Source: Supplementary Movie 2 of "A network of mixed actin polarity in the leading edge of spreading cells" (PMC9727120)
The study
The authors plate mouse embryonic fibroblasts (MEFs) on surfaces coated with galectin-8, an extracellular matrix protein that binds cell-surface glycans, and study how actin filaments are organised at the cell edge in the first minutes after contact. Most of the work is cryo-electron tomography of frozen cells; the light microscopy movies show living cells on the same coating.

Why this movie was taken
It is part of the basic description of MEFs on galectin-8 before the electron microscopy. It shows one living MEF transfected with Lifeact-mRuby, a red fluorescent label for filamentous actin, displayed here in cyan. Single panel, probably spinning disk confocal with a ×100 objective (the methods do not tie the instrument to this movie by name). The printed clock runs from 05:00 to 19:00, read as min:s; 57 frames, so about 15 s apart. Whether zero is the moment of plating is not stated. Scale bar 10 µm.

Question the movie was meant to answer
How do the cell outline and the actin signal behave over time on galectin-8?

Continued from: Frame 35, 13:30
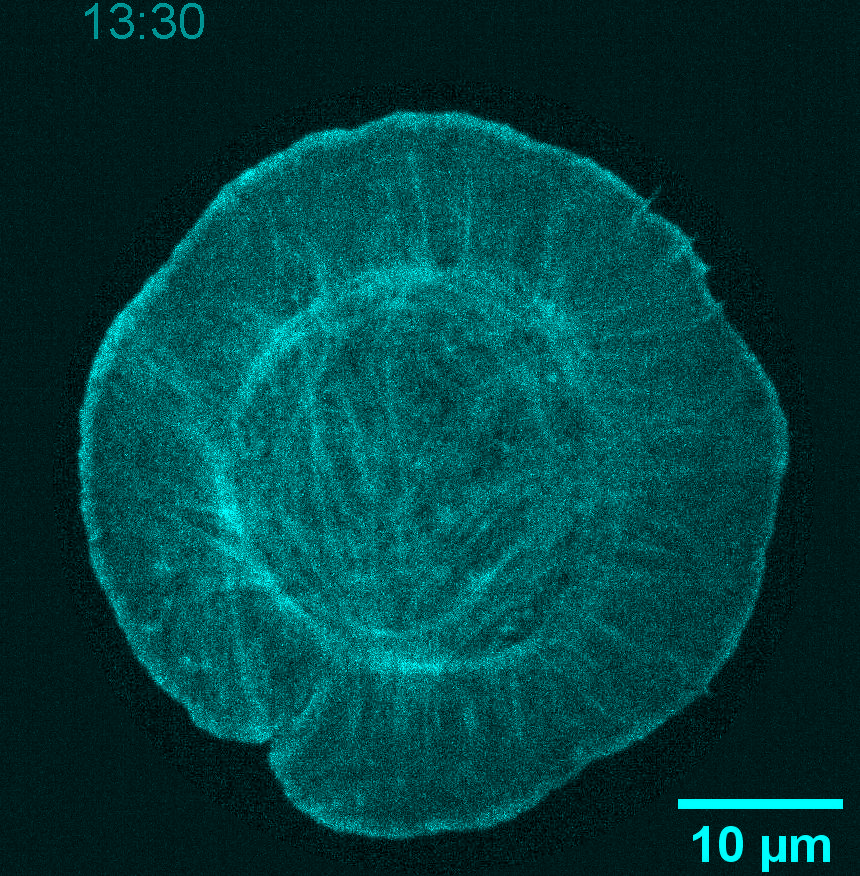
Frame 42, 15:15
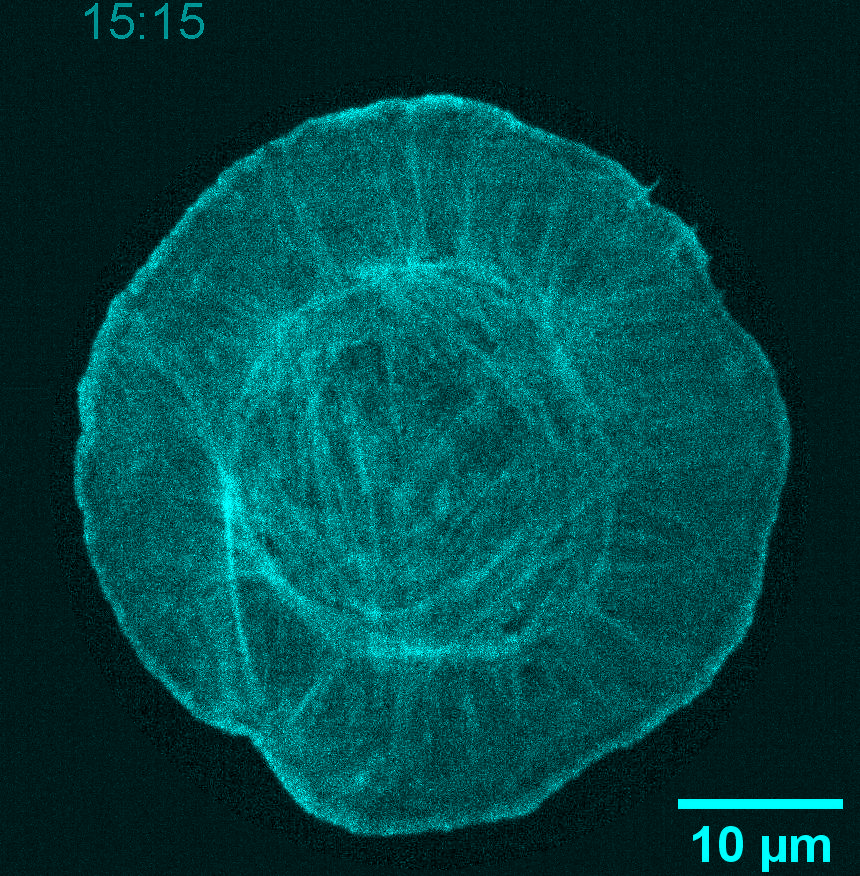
The cell is now strengthening its internal contractile scaffold while spreading slowly. The lower arc draws about 0.2 µm further inward and straightens, and beside it a radial bundle forms a straight cable between the ring's left corner and the lower margin, reaching close to the notch by 14:30. This resembles dorsal stress fibres linked to transverse arcs in other fibroblasts. The straightness and corners suggest tension, probably from myosin II. Some anchorage is likely at the cable's outer end, but HeLa cells on galectin-8 form neither mature focal adhesions nor circumferential actomyosin bundles (PMC8106957), so a classical stress fibre with its adhesion should not be assumed. Long bundles inside the ring persist, some converging near the lower arc.

Lifeact signal flickers, with bright frames at 14:15 and from 15:00. Even in these, the upper-left arc remains a broad, splayed band, so its loosening was probably real and arc tightening is local.

Allowing for a shared shift of the whole cell, the top, bottom and lower right gain about 0.3–0.6 µm and the sides 0.1–0.2 µm. Between 14:30 and 14:45 the long-lived lower notch becomes a shallow hollow as its lobes join, although the bundles there persist; these bundles alone therefore did not pin it. Fusion of neighbouring lobes is also how HeLa cells round up on galectin-8 (PMC8106957).

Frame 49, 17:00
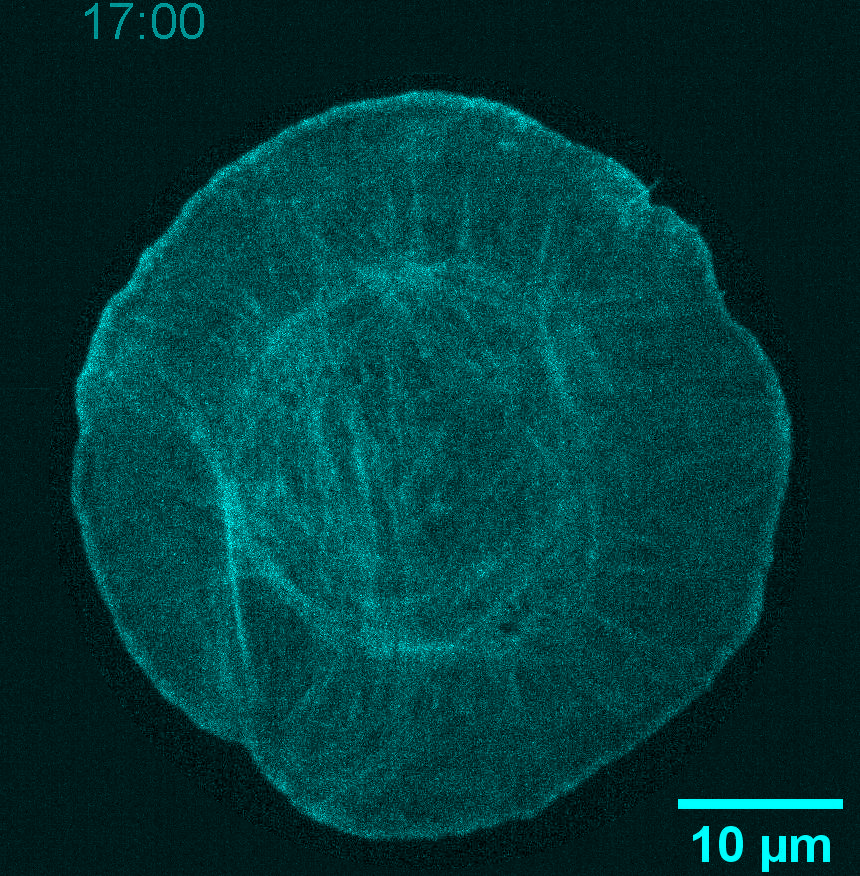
The cell has nearly stopped spreading and is mainly remodelling its internal scaffold. In 105 s the top and bottom gain only about 0.2–0.3 µm and the sides 0.1–0.2 µm, yet the thin actin-rich rim persists. The ring still drifts inward, at only about 0.1 µm/min, and arcs outside it hardly move, so inward flow of the arcs has slowed together with the edge. Lower assembly with membrane tension could explain both; flow in the outermost sheet is not resolved here. The main local gain, roughly 0.4–0.5 µm, fills the margin beside the old lower-left hollow. At the upper right the sheet rounds off around most former filopodia, leaving one clearly exposed.

The straight left cable keeps its course toward that hollow, and its inner end continues into a radial bundle above. By 16:30 a second, fainter strand stands apart from its outer half on the left, so the cable is beginning to fork or is recruiting a neighbouring bundle. The ring's right side shifts inward about 0.6–0.7 µm, and its upper-right part straightens and aligns with a radial bundle, as expected under tension. The overall signal flickers, so dimmer arcs at 17:00 need not mean filament loss.

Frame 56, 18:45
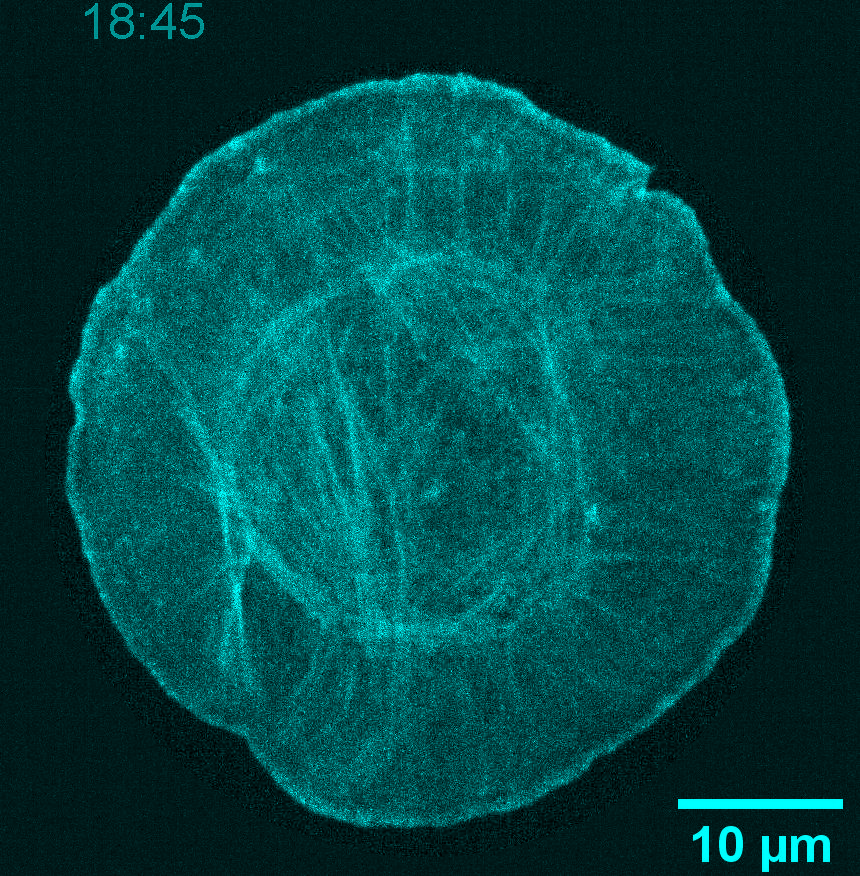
The cell's outer growth is almost balanced while its internal scaffold remodels. Discounting a shared shift of about 0.8 µm, the top, upper left and upper right gain roughly 0.2–0.4 µm, and the left and bottom 0.1 µm or less. At the upper right, the last exposed filopodium is absorbed as a corner of the sheet, again suggesting that branched assembly fills around a stalled bundle.

The fork in the straight left cable becomes pronounced: by 18:00 its outer half is two clear strands, which then kink toward the lower arc and end farther from the margin. Part of its anchorage probably slipped or was replaced while arc contraction pulled it sideways, as might be expected if adhesions stay immature on this coating. Its upper continuation lengthens toward the left margin.

The upper arcs narrow into a smoother ring, and the lower and right arcs creep inward at about 0.1–0.2 µm/min, consistent with actomyosin bundling. An actin patch beside the ring's right persists from 18:00, possibly endocytic or a small ruffle.

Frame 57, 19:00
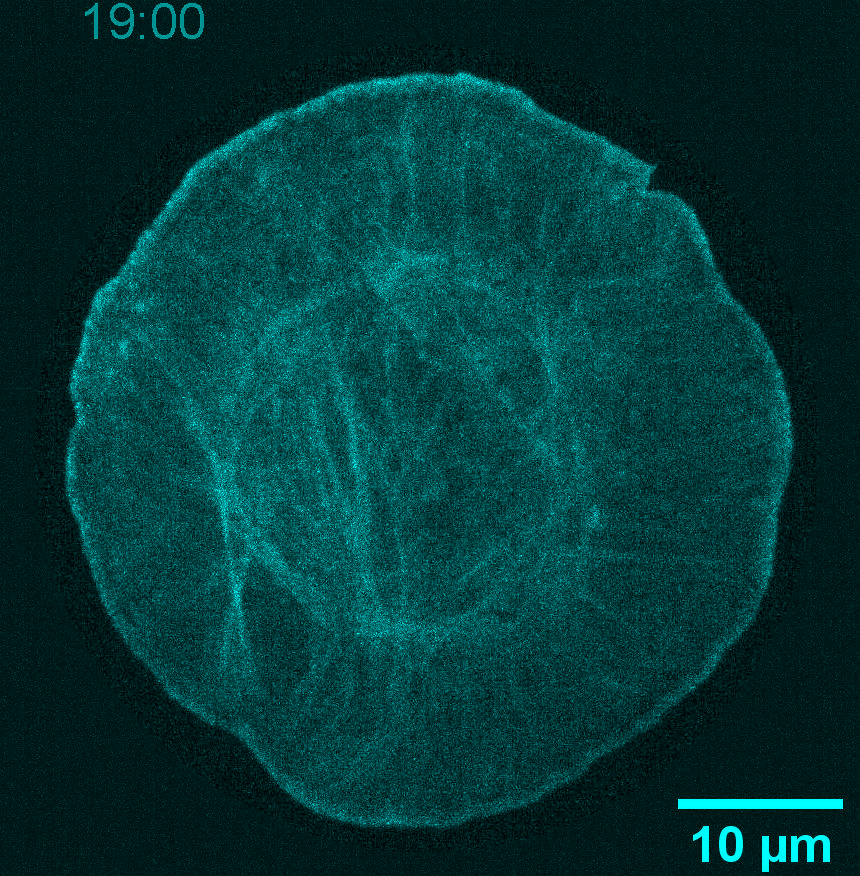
The cell holds its spread outline, with outward growth at the edge close to balanced by rearward flow and membrane tension. The perimeter moves by no more than about 0.1 µm in these 15 s. The pointed upper-right corner left by the absorbed filopodium gains 0.1–0.2 µm at most, too little to tell whether its bundle still elongates.

The Lifeact signal falls in the rim, sheet and centre together, so the fainter right and upper arcs do not show filament loss. The lower-left arc, the forked cable and the long bundles inside the ring keep their positions, suggesting that the internal scaffold is mechanically stable over this step.

Since 05:00 the cell has grown from roughly 33 to 44 µm across. Its lamellipodium advanced first in local bursts, then all round, and overtook nearly all filopodia, while inner actin drifted inward and gathered into a ring of arcs, probably contractile, linked to radial bundles.

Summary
This fibroblast grips galectin-8 through cell-surface sugars and spreads nearly isotropically. Its width grows from about 33 µm at 05:00 to 44 µm at 19:00, almost doubling its area (about 840 to 1530 µm²). At 05:00 filopodia ring an actin-rich margin. The sheet first advances in regional bursts, filling between filopodia whose tips hardly move. Growth is fastest from 09:15 to 11:15, at nearly 100 µm²/min, once most of the perimeter advances together. By 12:30 a smooth, actin-rimmed lamellipodium dominates; after 15:15 growth falls below 20 µm²/min, and by 19:00 the edge nearly holds. Probably Arp2/3-branched assembly drives the advance until rearward flow and membrane tension balance it.

Meanwhile the early arcs vanish by 08:30, apart from the one joined to the large spike. A diffuse belt forms by 09:15 and sharpens by 12:30 into a ring of arcs about 25 µm wide, which narrows to about 22 µm by 19:00 as the sheet outside widens. Inward movement of arcs is visible: about 0.4 µm/min outside the ring and 0.25 µm/min in it around 12:00, slowing to about 0.1 µm/min in the ring after 15:15, as the edge also slows. This suggests actomyosin contraction fed by lamellipodial actin, but myosin and adhesions were not labelled, and flow in the outermost sheet is not resolved.

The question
The movie answers this clearly for one cell, but only partly for galectin-8 in general. The outline changes from spiky (05:00) to scalloped (09:15) to smooth and round (12:30 to 19:00). It expands, speeds up, then slows, without sustained retraction or a lasting front and rear. Actin shifts from filopodia and a broad margin to a thin rim, a wide sheet with radial bundles, and an inner ring; long bundles also cross the centre by 13:30. Between 13:15 and 13:30 the signal drops by about 40% in one step and outline and arcs move as much as in about a minute, so time was probably lost or the focus reset there. The later dimness is not actin loss, and rates across that step are unreliable; a smaller jump precedes 08:30.

The paper's interference reflection movie of another MEF on galectin-8 shows similar rounded spreading, but at a nearly steady 90 µm²/min until about 20:00 on its clock, with a lobed, filopodial outline later. The early slowing and smooth outline here are therefore not general. Without another coating, the behaviour cannot be attributed specifically to galectin-8.

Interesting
First, the sheet overtakes filopodia whose bundles first become ribs (10:30), then stop short of the margin (12:30). This could mean that tip elongation stops while branched assembly continues. HeLa cells on galectin-8 also alternate filopodial and lamellipodial growth (PMC8106957). I am confident of the sequence, less so of the mechanism. Imaging VASP, formins and Arp2/3 together, with acute Arp2/3 inhibition, would test it.

Second, vesicles with dark lumens gain and lose actin coats within tens of seconds, including one coated at 12:00 and largely bare at 12:30. In RPE1 cells new macropinosomes shed an actin coat (PMC8590015); repeated coating might move or remodel them here. Their identity is moderately likely; recoating is tentative because focus could mimic it. Fluid-phase dextran with a membrane marker in fast volumes would help.

Third, the round cell builds a ring of arcs and an asymmetric straight cable (15:15), which shows a second strand by 16:30 and a fork and kink by 19:00. HeLa cells on galectin-8 lack circumferential actomyosin bundles and mature focal adhesions (PMC8106957), so the arcs may reflect cell type, and weak anchorage might let the cable slip. I am sure of the fork, unsure of its cause. Imaging paxillin and myosin II, cutting the cable with a laser and following the cell for longer would test this.

